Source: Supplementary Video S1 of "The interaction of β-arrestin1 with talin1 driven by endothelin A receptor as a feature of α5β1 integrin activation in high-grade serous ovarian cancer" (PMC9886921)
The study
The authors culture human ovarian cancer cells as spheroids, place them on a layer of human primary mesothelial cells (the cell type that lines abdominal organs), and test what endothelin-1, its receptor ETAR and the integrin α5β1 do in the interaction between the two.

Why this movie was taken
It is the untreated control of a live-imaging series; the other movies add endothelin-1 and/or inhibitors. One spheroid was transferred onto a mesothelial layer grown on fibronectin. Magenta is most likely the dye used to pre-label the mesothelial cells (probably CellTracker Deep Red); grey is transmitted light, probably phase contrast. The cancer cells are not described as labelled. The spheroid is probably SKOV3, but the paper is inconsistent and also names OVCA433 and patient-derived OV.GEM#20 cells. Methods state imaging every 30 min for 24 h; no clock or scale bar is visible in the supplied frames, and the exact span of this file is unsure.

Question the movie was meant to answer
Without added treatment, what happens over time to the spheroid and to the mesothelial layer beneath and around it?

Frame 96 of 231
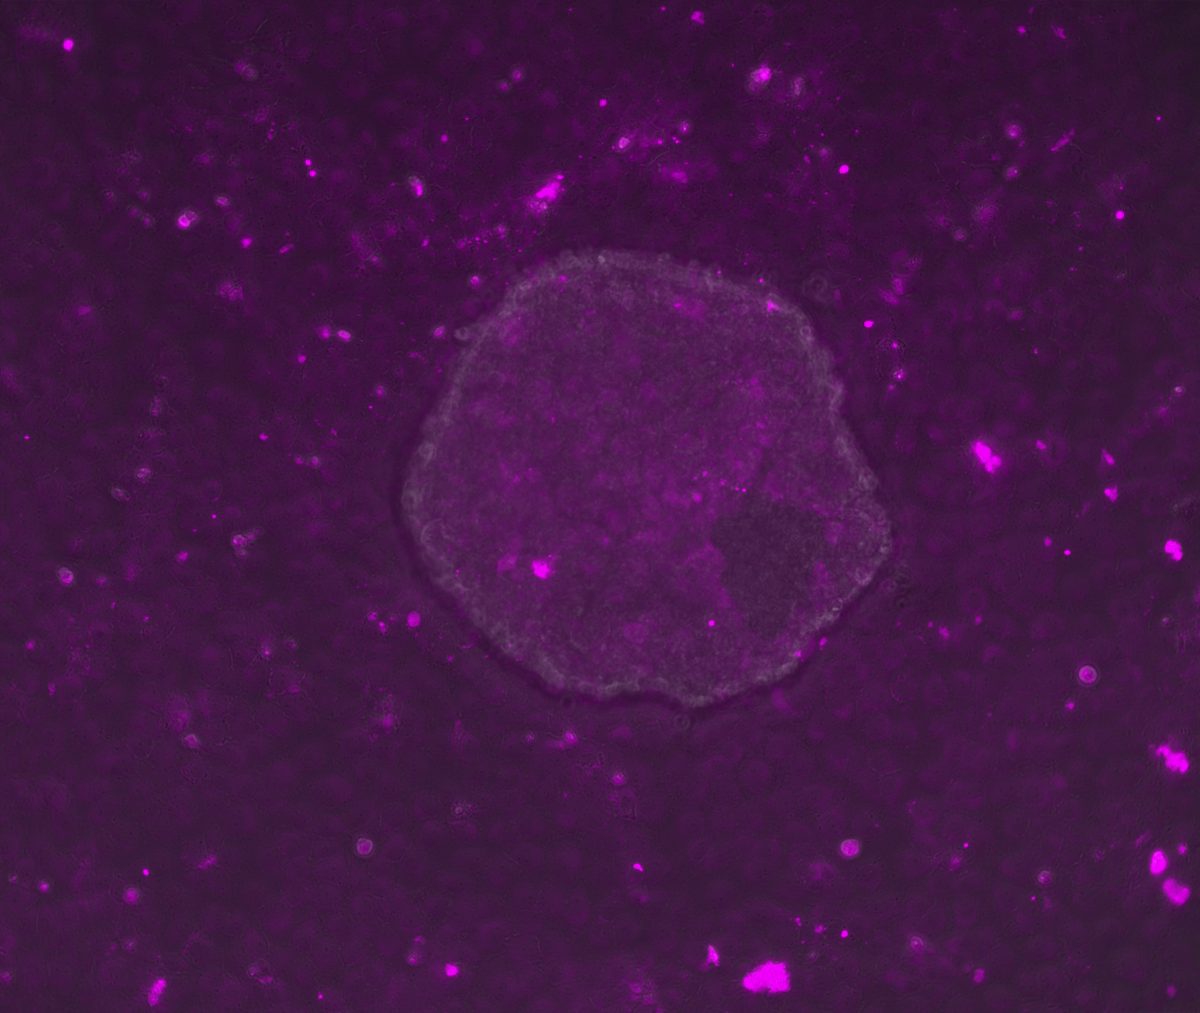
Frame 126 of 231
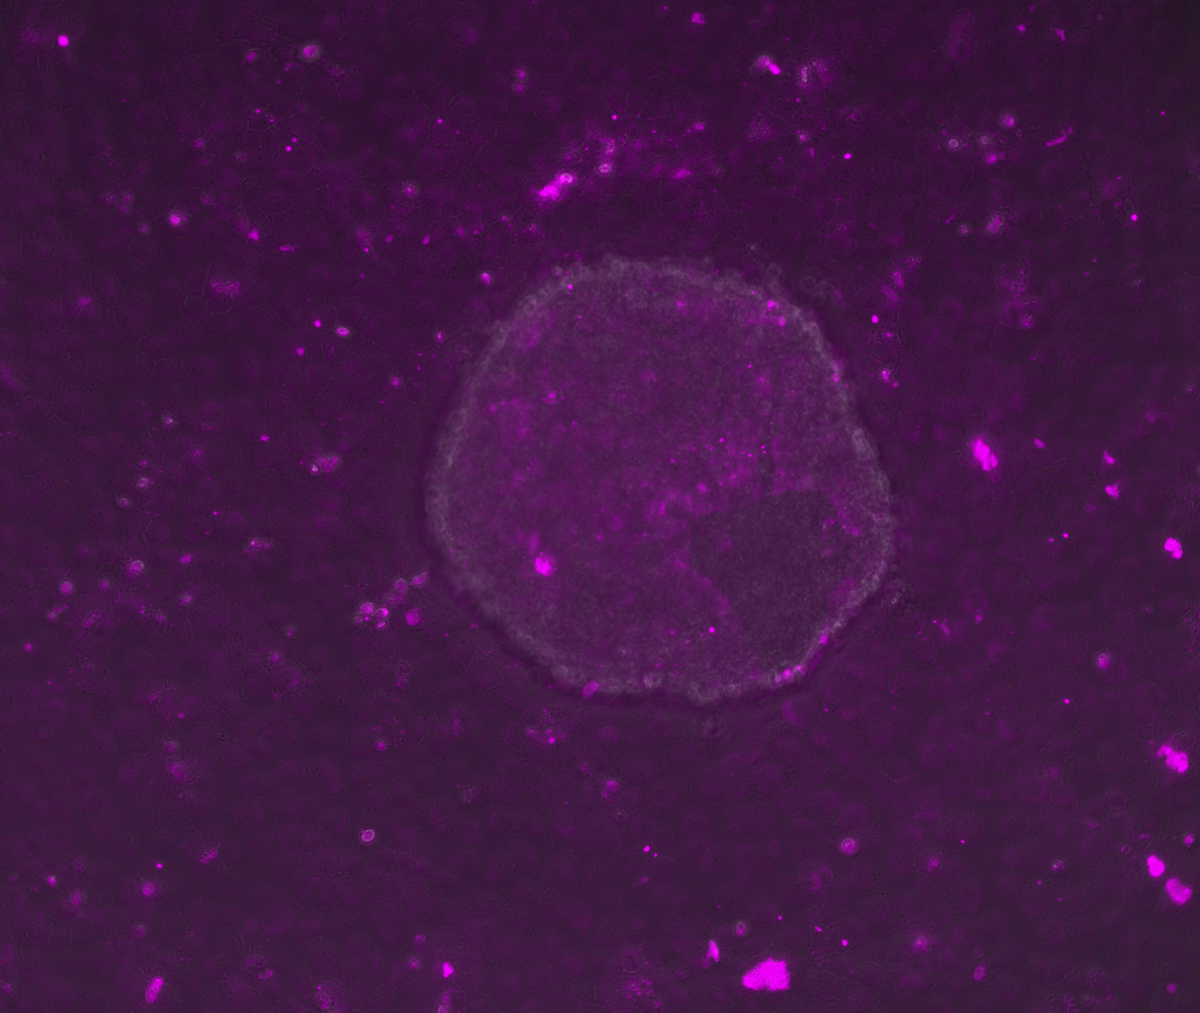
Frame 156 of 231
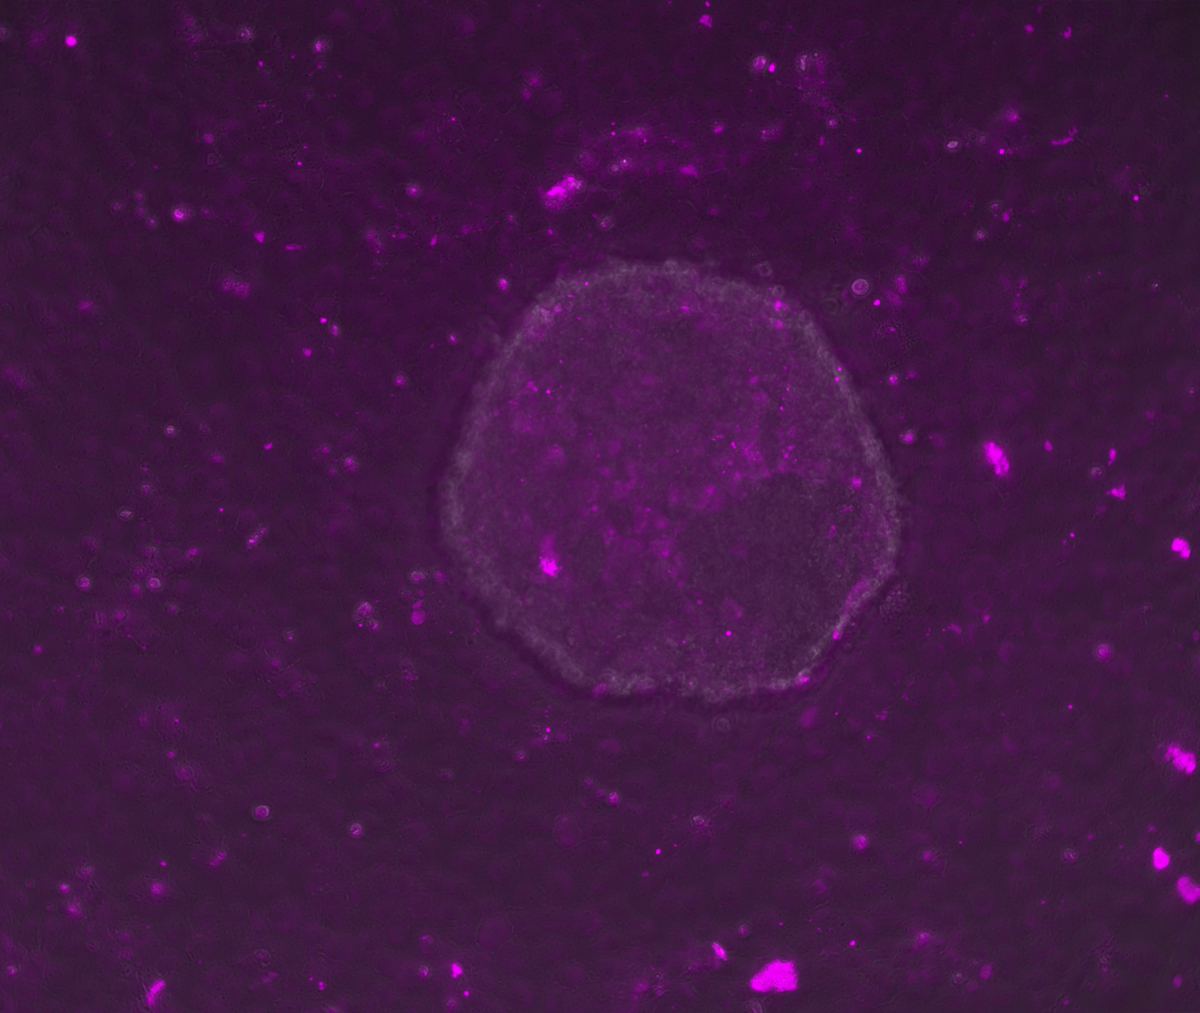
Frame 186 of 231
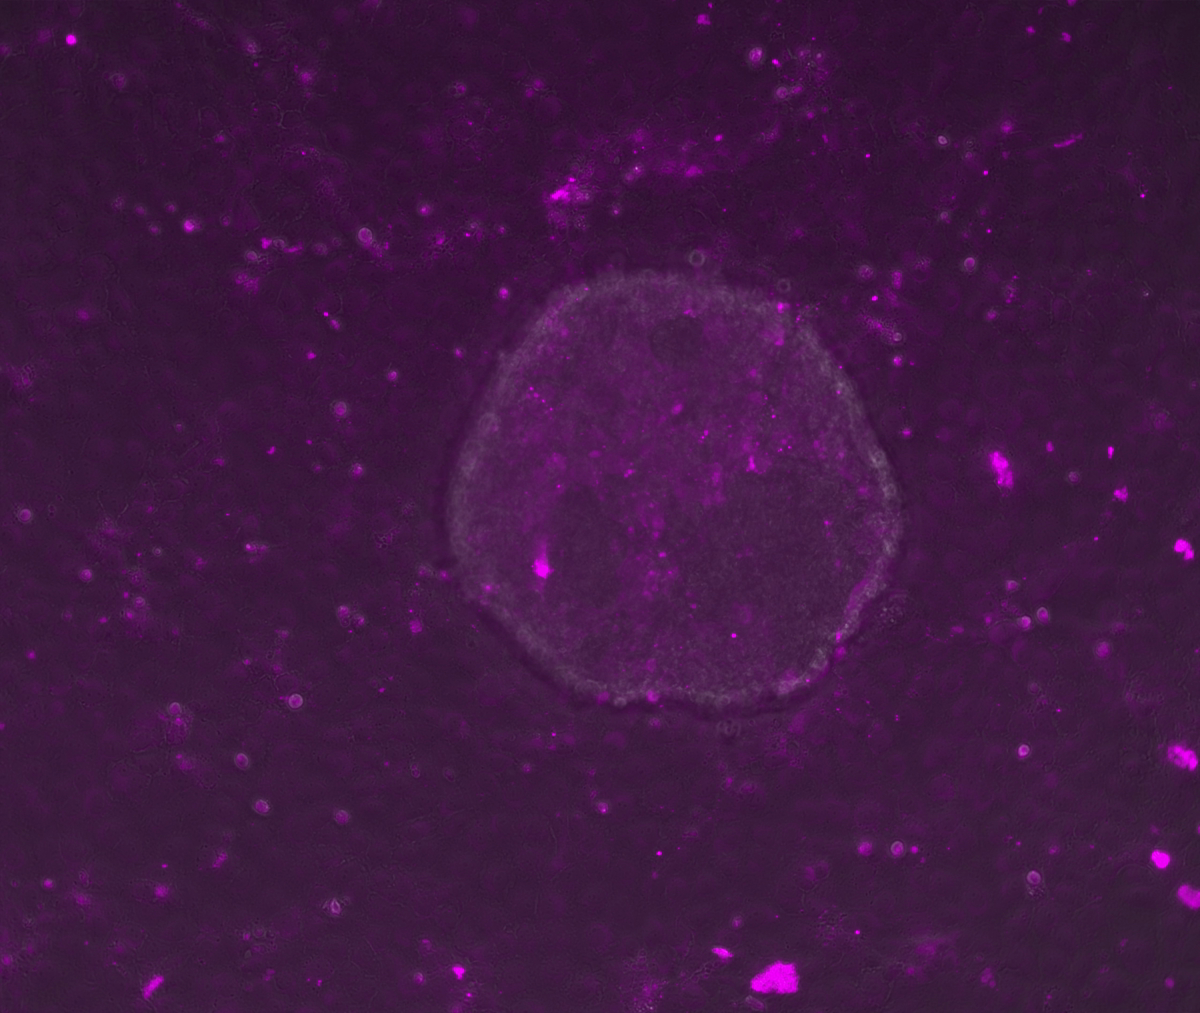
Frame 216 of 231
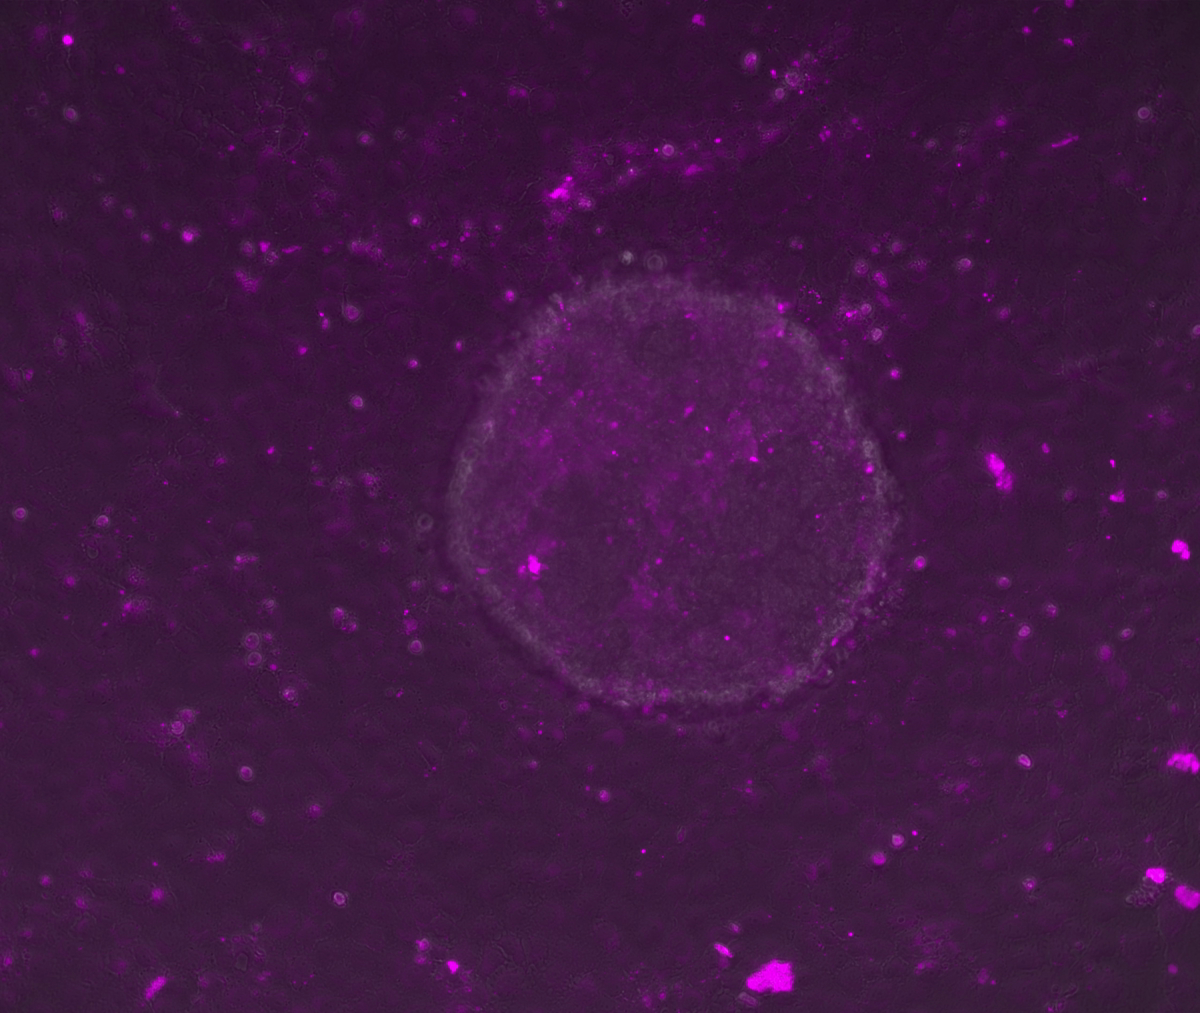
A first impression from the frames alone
The spheroid contracts toward its first mesothelial opening. Frames: the left and top borders draw inward by a visible fraction of the spheroid's width, while the right rim beside the first gap hardly moves. The footprint centre therefore shifts toward the cleared side. Symmetric compaction should bring all flanks in, and clearance-linked spreading should push the gap-side rim out; neither is seen. Established: ovarian cancer cells bind fibronectin through integrins including α5β1, and contractile aggregates shorten toward their firmest attachments. Inference: cancer cells may reach fibronectin through the gap and form an anchor there, so the first breach would set the direction in which the aggregate pulls. The fastest contraction and fastest gap growth also coincide (about frames 96 to 136). One spheroid with one early gap cannot exclude coincidence.

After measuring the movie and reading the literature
Tumour ball shrinks lopsidedly, late toward a hole
One ball of ovarian cancer cells shrank by about a sixth over roughly a day on a layer of lining cells: it first pulled in mainly on the side where the layer already had a hole and only later on the opposite side, so the hole did not simply set the direction of pulling.

No test of the cause was possible: there is one control spheroid, no adhesion or force marker and no imposed gap. The test the movie does allow, whether contraction points to the gap whenever a gap is present, came out against the claim in 1 of 2 phases.

The late asymmetry is real. The movie holds 46 distinct images, and the field drifts about 15 px rightward, which flattered the impression of a still right rim. After drift correction and rim tracing, frames 86-226 still show the left and upper-left flanks coming in about 41 px, the lower right moving out 12 px, and the centre shifting 27 px at 29 degrees below rightward. The opening lay at 34 degrees. Texture moved 24-27 px at the far side and about 3-10 px over the opening in frames 86-136.

The first third runs the other way. The opening is already present in frame 1. In frames 11-86 its own flank and the bottom retract most, by 19 and 27 px, while left, upper-left and top edges hold or move outward. Over frames 11-226 the shift points at -11 degrees, about 50 degrees off the opening. Overall shrinkage is equally fast in 36-86 and 86-136; only the far flank peaks with gap growth. The late shift is about twice what shrinking against one pinned flank would give, so the body also slides or rounds. The left flank keeps retracting, more slowly, after a left gap opens; that slowing could fit anchoring or simple relaxation.

In the other movies, 0 of 5 repeat it cleanly. With endothelin-1 (S2) the first gap is near the centre and the spheroid later extends toward a left-side hole. With the ROCK inhibitor (S9) the flank nearest the gap retracts most, with large drift and contractility blocked. S3, S5 and S10 shift without a clear early gap (rough masks). All are treated, so these are weak tests.

The best reading, inferred, is compaction and rounding with staggered release of flanks and some sliding. A late anchoring switch is not excluded, but it is post hoc and rests on one spheroid; I give it 0.1.

The paper plots hole area over initial spheroid size and links clearance to integrin and ROCK-dependent contraction; I found no direction of contraction in the passages and figures read. Inward flow in contractile aggregates is known (PMC11285874). Six searches found no paper linking contraction direction to a first mesothelial gap; that does not establish absence.

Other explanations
(1) Contraction toward an anchor in the first gap, about 13%. For: late angle 29 vs 34 deg; in frames 86-136 texture moves about +24 to +27 px at the left and about +3 to +10 px over the gap; timing of the far flank. Against: the gap existed from frame 1, yet in frames 11-86 its own flank retracted and texture there moved up 20-28 px; the net shift misses the gap; the late shift exceeds pinned shrinkage. The left flank kept retracting after a left gap opened (620 px at frame 156, 5810 at 216), as did the top after a top gap opened. A weaker form, anchoring only once the gap passes about 9600 px near frame 86, is post hoc.
(2) The mesothelial layer moves or retracts, driving both gap and shift, about 17%. For: the gap centroid migrates up about 37-47 px in 11-86, in step with the lower-right flank. Against or undecided: dye flow under the spheroid is too noisy.
(3) Stage drift or tracing error as the whole cause, about 5%. Drift explains about a quarter of the uncorrected horizontal late shift (31 to 24 px), not 40 px of left-flank retraction.
(4) Something else, including rolling of a thick body, about 5%; no z-stack is available.

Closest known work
Nearest opened: PMC11285874 (passages). Same: contractile cell aggregates on adhesive areas show inward bulk flow with outward basal migration. Differs: micropatterns, treated as axisymmetric, no mesothelium or gap. What is left as new is only a description: one spheroid on mesothelium contracts first on its gap side and then from the opposite side.
PMC9886921 (source; passages; figures): same movie; integrin and ROCK contractility linked to hole area; it also cites integrin/talin-dependent myosin traction in clearance (the cited paper was not opened). No direction of contraction found.
PMC8337086 (passages): layer flows and density at topological defects affect clearance; about the layer, not the spheroid.
PMC12110144 (passages): cleared area over initial spheroid area; nothing on direction in passages read.
PMC10804625, PMC6769856: not opened, openings of abstracts only; no matching result seen.

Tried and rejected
Threshold rim mask: captured halo and loose cells, and its sector values were discarded for the polar trace checked by eye. First polar trace slipped outward at the bottom. First dark-gap threshold lost the obvious gap by frame 126; a check contours, which follow the visible gaps, were used, though they fragment after about frame 196. Registration against one frame jumped by ~100 px; replaced by consecutive tile medians. First cross-movie run returned nothing. The a check mask failed for S9 and was rough elsewhere; S9 and S2 were retraced. S9 drift is large (-38,+30 half-px), so its sectors are approximate; its gap detector also returned regions at the rim, so the upper-left gap was picked by eye. Masks for S3, S5 and S10 include tails and halos and were not retraced. Dye flow under the spheroid was too noisy. Tests needed but not possible here: control replicates, adhesion markers, traction, a gap made under a chosen flank.

